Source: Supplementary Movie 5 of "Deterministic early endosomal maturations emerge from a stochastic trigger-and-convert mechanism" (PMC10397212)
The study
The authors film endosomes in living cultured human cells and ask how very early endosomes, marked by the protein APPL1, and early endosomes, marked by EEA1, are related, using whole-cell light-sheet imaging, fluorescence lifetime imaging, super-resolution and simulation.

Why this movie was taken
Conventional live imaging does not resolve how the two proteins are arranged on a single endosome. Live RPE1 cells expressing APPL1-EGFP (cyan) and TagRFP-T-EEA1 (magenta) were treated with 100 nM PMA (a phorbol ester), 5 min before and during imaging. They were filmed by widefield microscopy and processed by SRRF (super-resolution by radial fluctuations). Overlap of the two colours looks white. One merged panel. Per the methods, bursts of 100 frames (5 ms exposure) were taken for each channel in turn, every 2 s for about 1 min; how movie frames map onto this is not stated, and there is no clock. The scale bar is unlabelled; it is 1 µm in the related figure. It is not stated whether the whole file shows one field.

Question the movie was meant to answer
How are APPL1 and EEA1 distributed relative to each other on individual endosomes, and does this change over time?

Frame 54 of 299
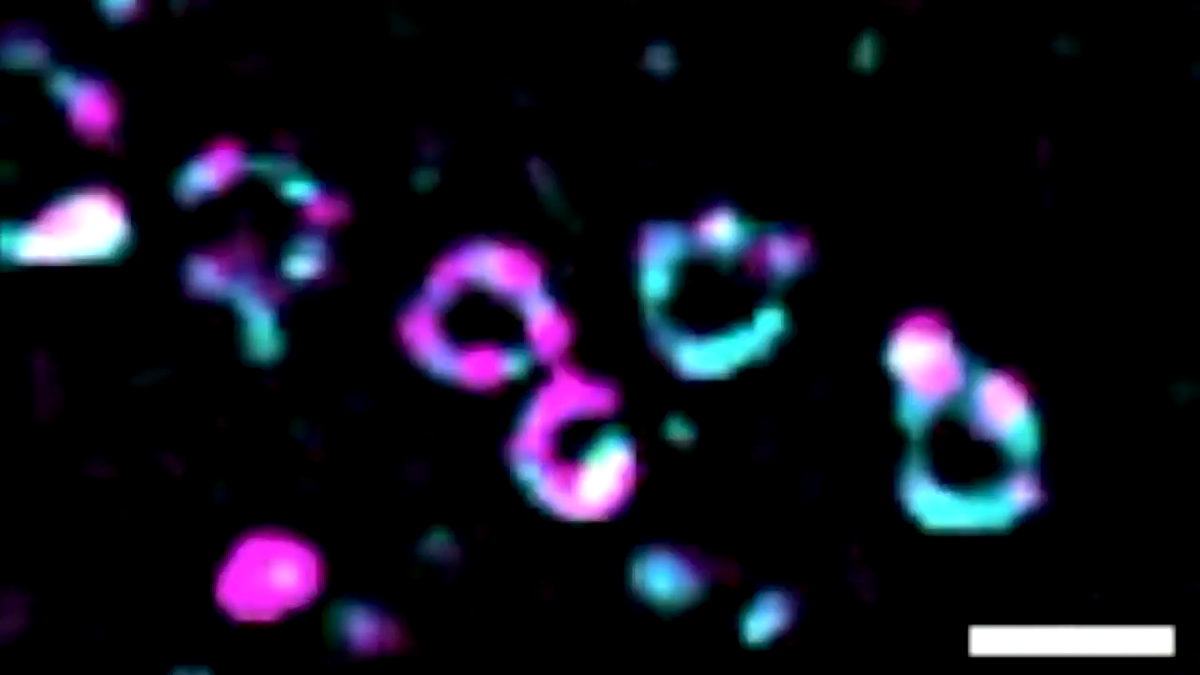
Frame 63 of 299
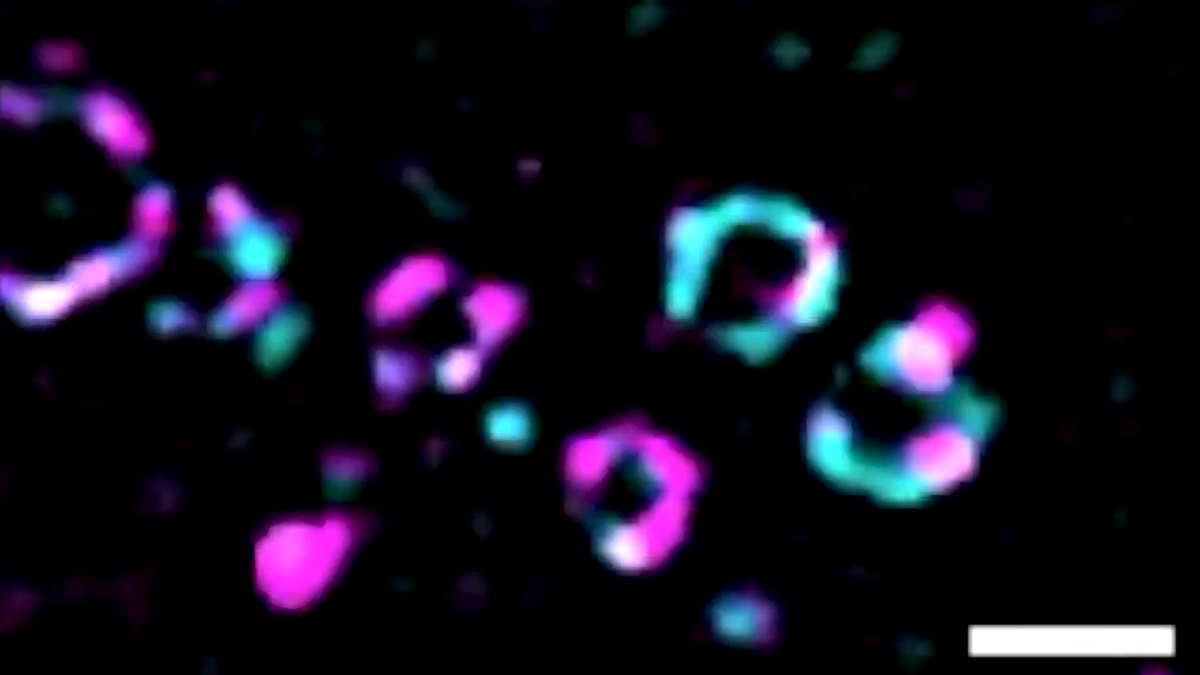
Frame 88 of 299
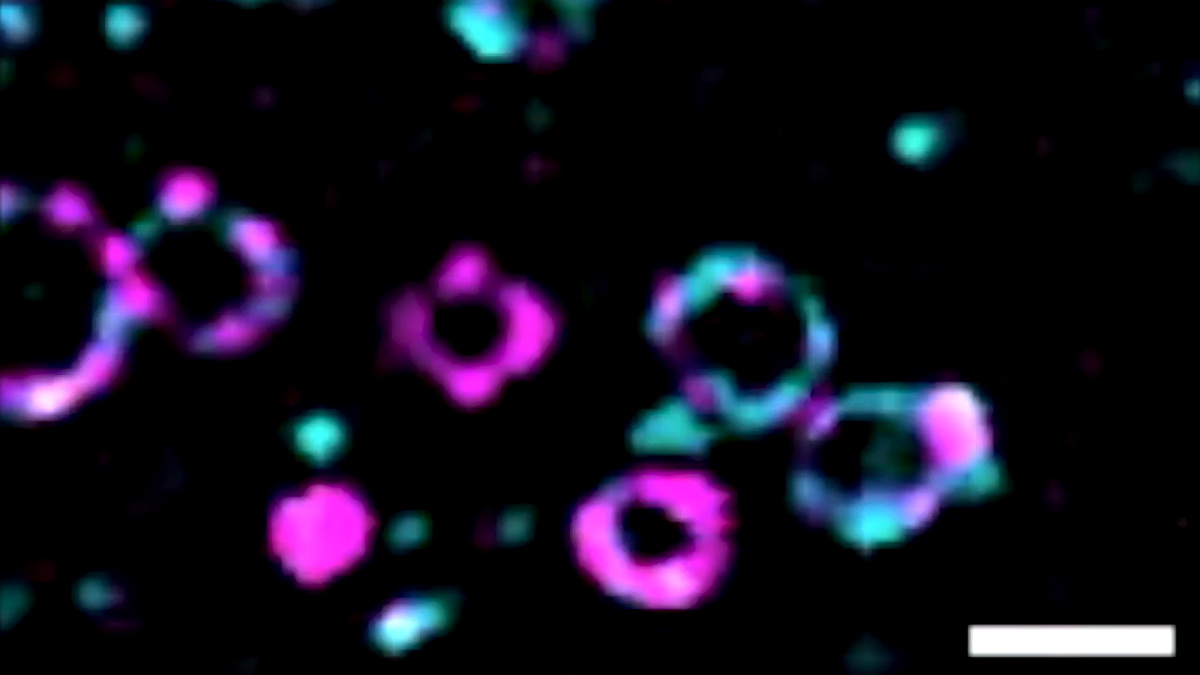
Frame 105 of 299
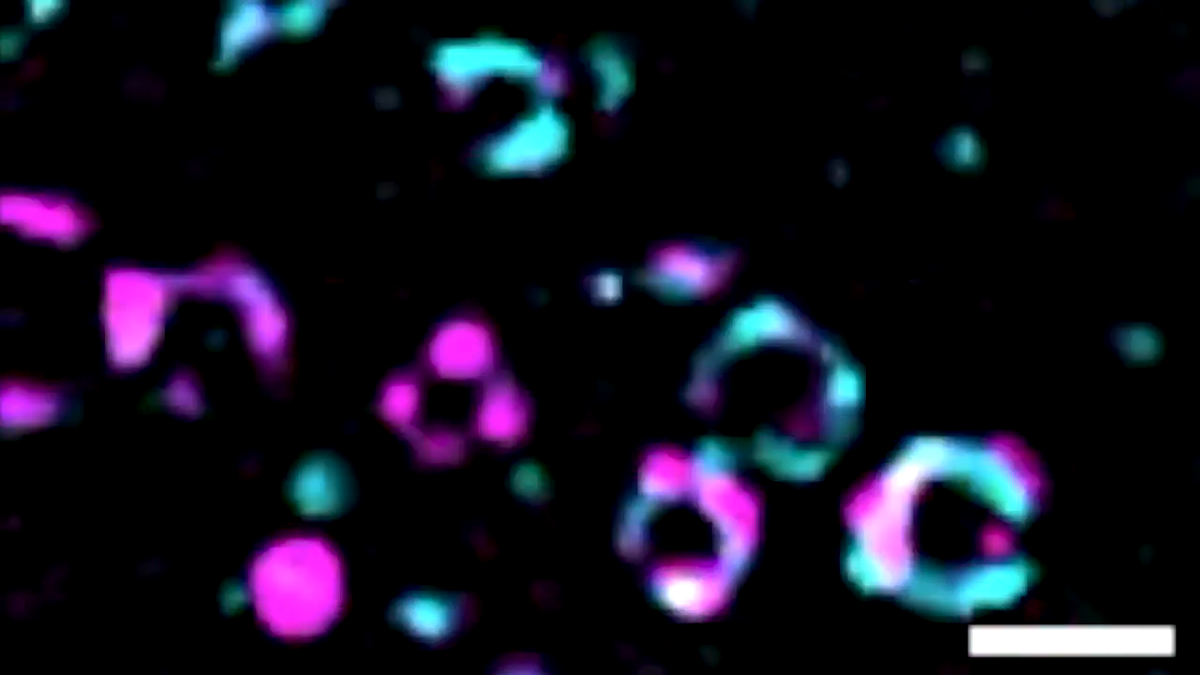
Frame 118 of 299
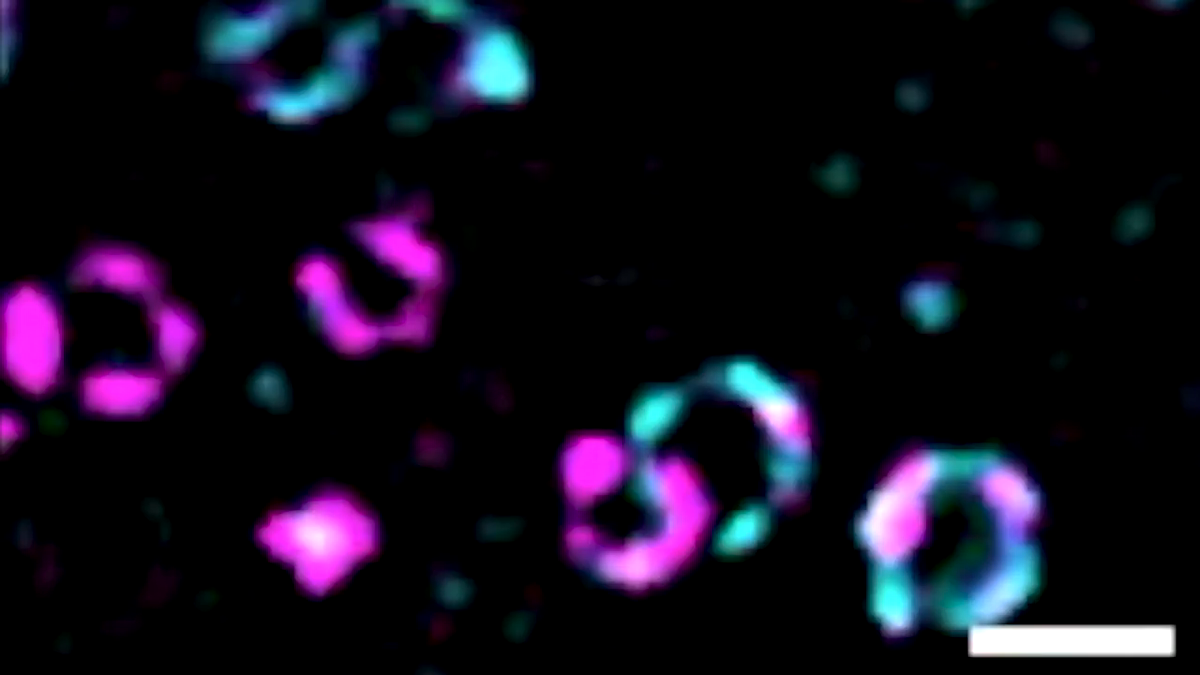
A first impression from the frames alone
Two touching endosomes at the field edge lose APPL1 over about the same interval, with dense EEA1 at their contact. Seen: both carry APPL1 and EEA1 early (17-54). They lie against each other in several images from about 68 to 102, with EEA1 thick at the contact (77, 102). By about 105-118 both show almost only EEA1, and a dense EEA1 body sits between them (105-118). My notes barely treated this pair. It is an earlier conversion than the later three and raises the possibility that contact couples the partners' conversion. Other APPL1 endosomes in the field stayed APPL1-rich, so this was not a field-wide loss. Inference: EEA1 or PI3P-rich membrane may be shared across the contact, or two endosomes of similar age may simply coincide.

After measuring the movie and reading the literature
One touching endosome pair swaps markers together
In one pair of touching endosomes, both lost their first marker at nearly the same time, but two well-separated endosomes in the same film were just as close in time by one measure, so the film does not show that touching links the change.

The test this idea needs, many touching pairs against non-touching pairs at equal distance, cannot be run: there is one such pair in one cropped field. What could be tested in its place does not favour coupling.

The observation itself is real. Endosomes first carry APPL1 and later EEA1. In one fixed box, the large cut-off ring L held an APPL1 share of 0.41 at frames 34-55, then 0.20 by 67-73 and 0.09 by 103-112. Its neighbour A fell from about 0.4 to 0.27 at 73 and nearly zero at 109. Midpoints are 81 and 93. APPL1 elsewhere in the field held steady, so bleaching or focus is not the cause. An EEA1 bridge between the two appears at 58-64 and the walls merge from 88.

The dense contact comes late. In 0 of 8 images at 64-85 did contact EEA1 exceed the two free walls added; at 88-103 it did in 5 of 6, averaging 1.27 times. With clipped, processed data, overlap of two walls may be enough. APPL1 there was 0.58 of its sum, which agrees with the authors' counter-clustering, but it was also low earlier.

Is the timing special? Among 15 pairs of six timed rings, A-L is closest by midpoint (12 frames) but second by last-above-0.2, where E-F, about a micrometre apart at that time, is closer (7 against 9). A third ring, C, near A, converted first and came within about 90-150 nm of A when A began to fall, so A had another possible trigger. E overlapped EEA1-rich D in 12 of 12 sampled images at 112-178 without losing APPL1 then (0.54 against 0.57-0.60 earlier), although it declined slowly afterwards. In favour of coupling, L was flat for about 50 frames and fell as bridging began, with A following.

The source paper already reports contact-triggered conversion, with chains of events in Fig. 1b and about as many unaided as collision-induced conversions in Fig. 1f. This pair is not described in the parts I read. The three other movies opened cannot resolve such pairs. Searches found no report of docked endosomes converting together. I conclude: a true single instance of known conversions close in time; common age or chance is most likely, and mutual coupling about 8%.

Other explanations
1. Contact between L and A couples their conversions (about 10%). For: onset near first bridging. Against: 0 of 8 images show dense contact EEA1 during most of L's loss; unattached E-F as close; E did not convert during its long D contact; n=1 pair. E also slowly converted after leaving D (0.47 at 179-210, 0.37 at 211-240), so a delayed effect of contact is not excluded.
2. The paper's one-way trigger: already-converted C triggered A (about 15%). For: C was about 90-150 nm from A at 70-73, when A fell. Against: bridge to C only 20-45 of 255, against 105-120 to L in the same images; does not explain L.
3. Bleaching, focus, scaling or change of measuring region makes APPL1 vanish (under 5%). Against: neighbours keep APPL1; one fixed box gives the same fall in L.
4. Sub-claim, dense EEA1 at contact is two overlapping walls plus SRRF nonlinearity and clipping (about 65%). For: absent at 64-85, only 1.27 of the sum at 88-103. Against: CI excludes 1, and APPL1 is 0.58 of its sum; but APPL1 was low there at 64-85 too and subtraction is least safe in clipped pixels.

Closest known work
PMC10397212 (source paper; the only paper opened): same conversion, contact proposed as trigger, chains of contact in Fig. 1b, counter-clustering in Fig. 1g,h. Left as new: only that two mixed APPL1/EEA1 rings, apposed and not fused, finished close together, in 1 pair.
Not opened, search openings only: PMC7194439 (EEA1 vesicles fusing with incoming EGF vesicles) and PMC9359993 (kiss-and-run of Rab5 vesicles with sorting endosomes). Zoncu et al. was read only as cited in the source. Searches 17-19 and 31-34 returned no title or opening on synchronised conversion of docked endosomes; searches are title/abstract only.

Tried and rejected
Automatic tracking of A, L and C drifted, so they were hand-centred every third frame. C's midpoint (27, CI 15-39) is unreliable; its thresholds (0.2 at 52, 0.1 at 67) are used. E's tracker slipped at some frames (109, 169). The automatic E-D joined detector gave 43 of 45 at 112-178 but also 6 of 7 at 190-204, when D is visibly apart at 190, so it failed its negative check and is not used; E-D apposition rests on the 12 montage images. My earlier statement that E-F made contact is withdrawn as a test: mean gap was about 190-330 nm at 87-110. In the fixed box L ends at 0.09-0.11, not zero, because the box takes in other signal. Bleed-through factors 0.16-0.25 did not change L's earlier level.

